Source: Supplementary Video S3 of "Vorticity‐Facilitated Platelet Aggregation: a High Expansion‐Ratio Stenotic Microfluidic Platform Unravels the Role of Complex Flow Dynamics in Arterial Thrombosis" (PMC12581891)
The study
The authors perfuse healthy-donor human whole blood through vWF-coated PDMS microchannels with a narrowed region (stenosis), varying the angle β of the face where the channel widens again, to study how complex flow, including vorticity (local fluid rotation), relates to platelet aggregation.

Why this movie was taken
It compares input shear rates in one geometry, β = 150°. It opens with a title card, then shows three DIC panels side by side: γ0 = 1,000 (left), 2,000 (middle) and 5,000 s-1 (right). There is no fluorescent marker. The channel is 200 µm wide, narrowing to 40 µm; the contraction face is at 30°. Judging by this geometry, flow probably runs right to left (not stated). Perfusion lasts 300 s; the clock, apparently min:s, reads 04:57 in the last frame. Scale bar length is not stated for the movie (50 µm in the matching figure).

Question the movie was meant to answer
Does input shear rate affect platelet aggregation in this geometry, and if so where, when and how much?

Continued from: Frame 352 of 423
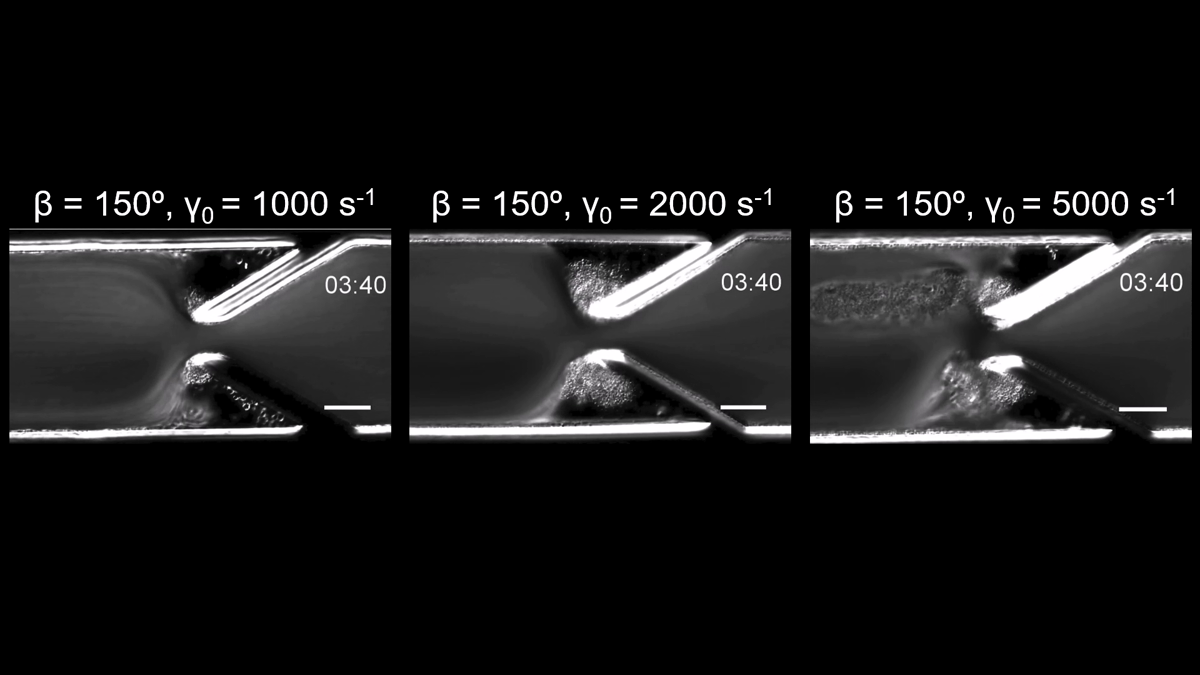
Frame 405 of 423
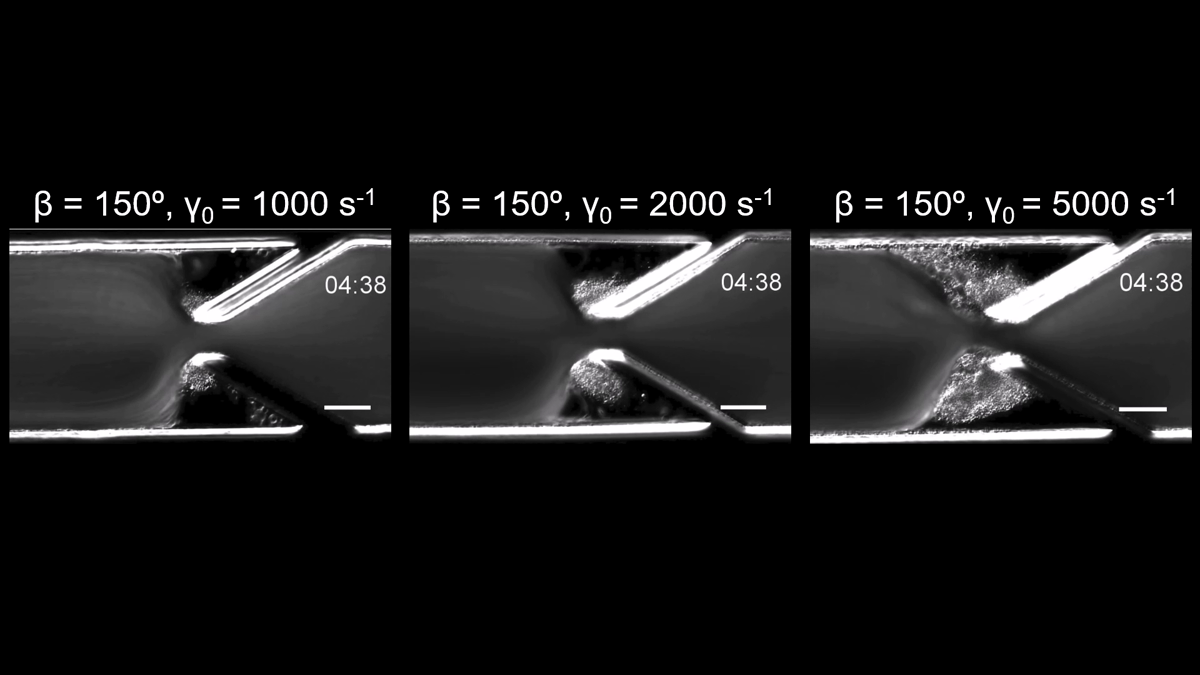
Platelets at 5,000 s⁻¹ have reorganised into two large wedges that nearly span from each lip to the side wall, enclosing dark pockets without visible eddies. The long tail shifts toward the side wall by 03:49 and breaks around 04:00. One isolated piece then holds its position in midstream while it fades, and is gone by about 04:18; it was probably stuck to the floor or roof and wore away, while other parts may have joined the wedge. The opposite aggregate stretches downstream along the wall around 04:09, then shortens and steepens by 04:38, becoming coarser and sharper-faced. Drag pressing loose platelets back, or αIIbβ3-linked contraction, could explain this, though focus affects the texture.

I overstated "easily shed": the tails are lost, but the cores attached to the lips persist and remain large.

At 2,000 s⁻¹ one aggregate shrinks from 03:40 and the other enlarges until about 04:00, then shrinks too. From 04:16 red cells swirl again in both pockets, between each smaller aggregate and the side wall, so rotation persists or returns as the platelets give up space. Loss or compaction now outweighs capture. At 1,000 s⁻¹ the patches stay small. The lasting advantage has thus moved to the highest shear rate, perhaps because stretched vWF captures more platelets there.

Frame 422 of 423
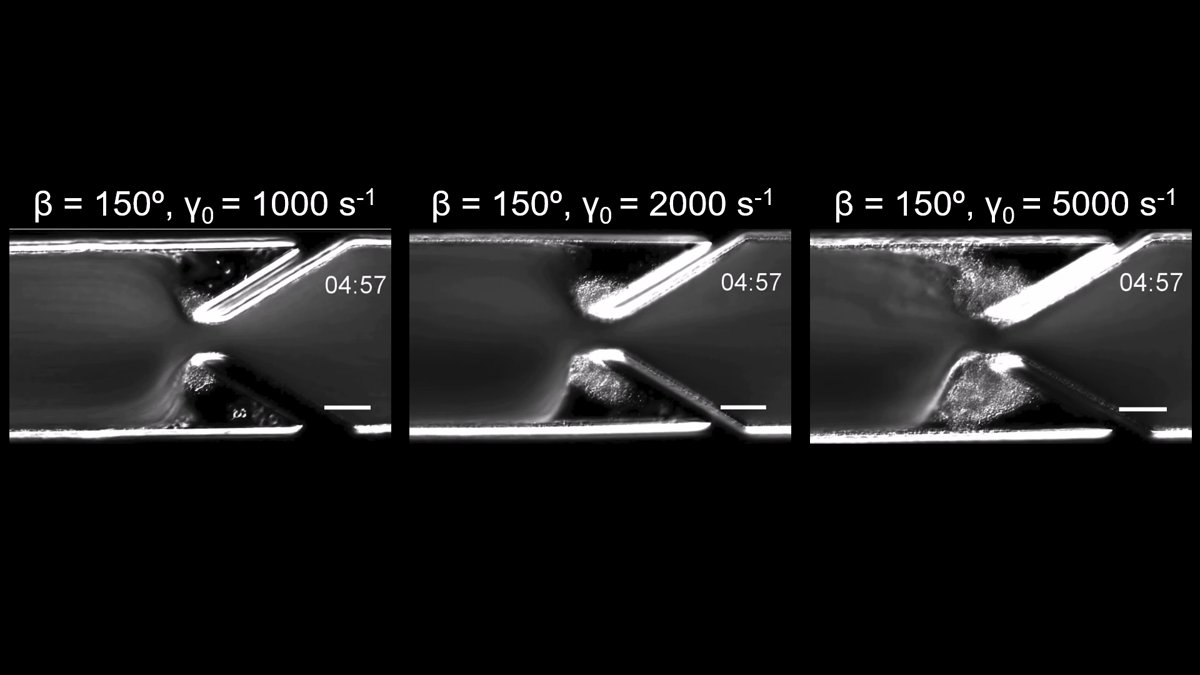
Platelet aggregates at 5,000 s⁻¹ end the run still the largest of the three, though less extended. From 04:42 to 04:45 one pulls away from the jet's smooth border, leaving a dark, probably plasma-filled gap, and it stays a dense, rounded mass to 04:57 with little loss of area. Since the border itself barely moves, αIIbβ3-linked contraction or shedding of loose platelets fits better than the jet pressing it back. The opposite aggregate loses its downstream extension between about 04:47 and 04:57, leaving a ragged, blurred front, so erosion continues.

At 2,000 s⁻¹ small aggregates persist, and red cells swirl again in both pockets around 04:44–04:48, between the aggregate and the side wall. The eddies thus share the pockets with the platelets, which argues against lasting blockage. At 1,000 s⁻¹ the patches remain small.

In this run, then, aggregates form at the same lips at every input shear rate, but shear alters timing, size and stability: small and steady at 1,000 s⁻¹, a large but transient build-up at 2,000 s⁻¹, and the earliest start and largest final masses at 5,000 s⁻¹.

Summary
Platelets in flowing blood probably attach to vWF through GPIbα and link to one another through αIIbβ3; DIC shows the clumps but not these bonds. Blood leaving the stenosis forms eddies behind both lips from 00:00 at every input shear rate. Granular clusters then collect at the lip tips, where the jet leaves the wall: at 5,000 s⁻¹ from about 00:07–00:16, and at 1,000 and 2,000 s⁻¹ by about 00:20–00:30. At 2,000 s⁻¹ platelets also coat the throat-facing surfaces of the lips; at 00:32–00:40 these layers slide downstream, one tearing off by 00:38 and the other lodging at its tip. Both aggregates are re-established by 01:08, grow large to about 02:38, then shrink unevenly and end smaller. At 5,000 s⁻¹ the clumps grow more slowly until 03:00, throw out tails at 03:01 and 03:27, lose them by 04:18, and end as the largest masses. At 1,000 s⁻¹ compact patches form by about 00:50 and enlarge only slowly. Net size thus reflects capture, movement, loss and perhaps contraction. Red cells enter and leave the eddies within seconds, without matching changes in the aggregates.

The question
Input shear rate appears to affect aggregation, but the movie answers only partly. The main site is the same at every rate: the downstream corner of each lip, spreading into the pocket behind it, with added material inside the throat at 2,000 and 5,000 s⁻¹. Amount and timing differ. At 1,000 s⁻¹ aggregates stay small; at 2,000 s⁻¹ they lead at about 02:03–02:28 (frames 265 and 288), then shrink; at 5,000 s⁻¹ they start first, draw level by about 03:00, then overtake (frame 352) and end largest (frames 405 and 422). The ranking at a given moment therefore depends on when one looks. The late shrinkage at 2,000 s⁻¹ may belong to this run: two other recordings of the study in this geometry at 2,000 s⁻¹ keep sizeable aggregates to about 04:55. One run per rate, focus shifts and no platelet marker limit certainty. Local shear, vorticity and platelet delivery all change with input rate, so their effects cannot be separated. In another stenosis channel, aggregates began at the tip before any vortex was seen there (PMC3806794), so an eddy is not always required for the start.

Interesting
1. Red cells leave the eddies for seconds at a time, then return: at 2,000 s⁻¹ they swirl again in both pockets from 04:16, between aggregate and side wall. Plasma skimming from the cell-poor wall layer could feed the eddy when it looks empty. I am fairly sure of the clearing and return, unsure of the cause. Fluorescent tracer beads and labelled platelets would show whether rotation and delivery continue.

2. Whole platelet masses move: throat layers slide off at 2,000 s⁻¹, and at 5,000 s⁻¹ tails appear within about a second and are later lost while lip-attached cores remain. In other work, vWF-linked platelet strings and clumps roll along coated walls at about 4,000 s⁻¹ with added vWF (PMC7488753), so GPIbα–vWF bonds may hold these masses before αIIbβ3 secures them. The movements are clear; the mechanism is a guess. Labelled vWF, with αIIbβ3 blockade or blebbistatin, would test it.

3. The patches at 1,000 s⁻¹ stay small even as cell-rich eddies circle beside them. Weak vWF activation may limit growth, but visible red cells do not report platelet supply; in another device, aggregates drew platelets only from a thin layer at the wall (PMC3806794). My confidence is moderate for the slow growth, low for the cause. Counting labelled platelet arrivals, with and without ristocetin to promote vWF–GPIbα binding, would distinguish these.

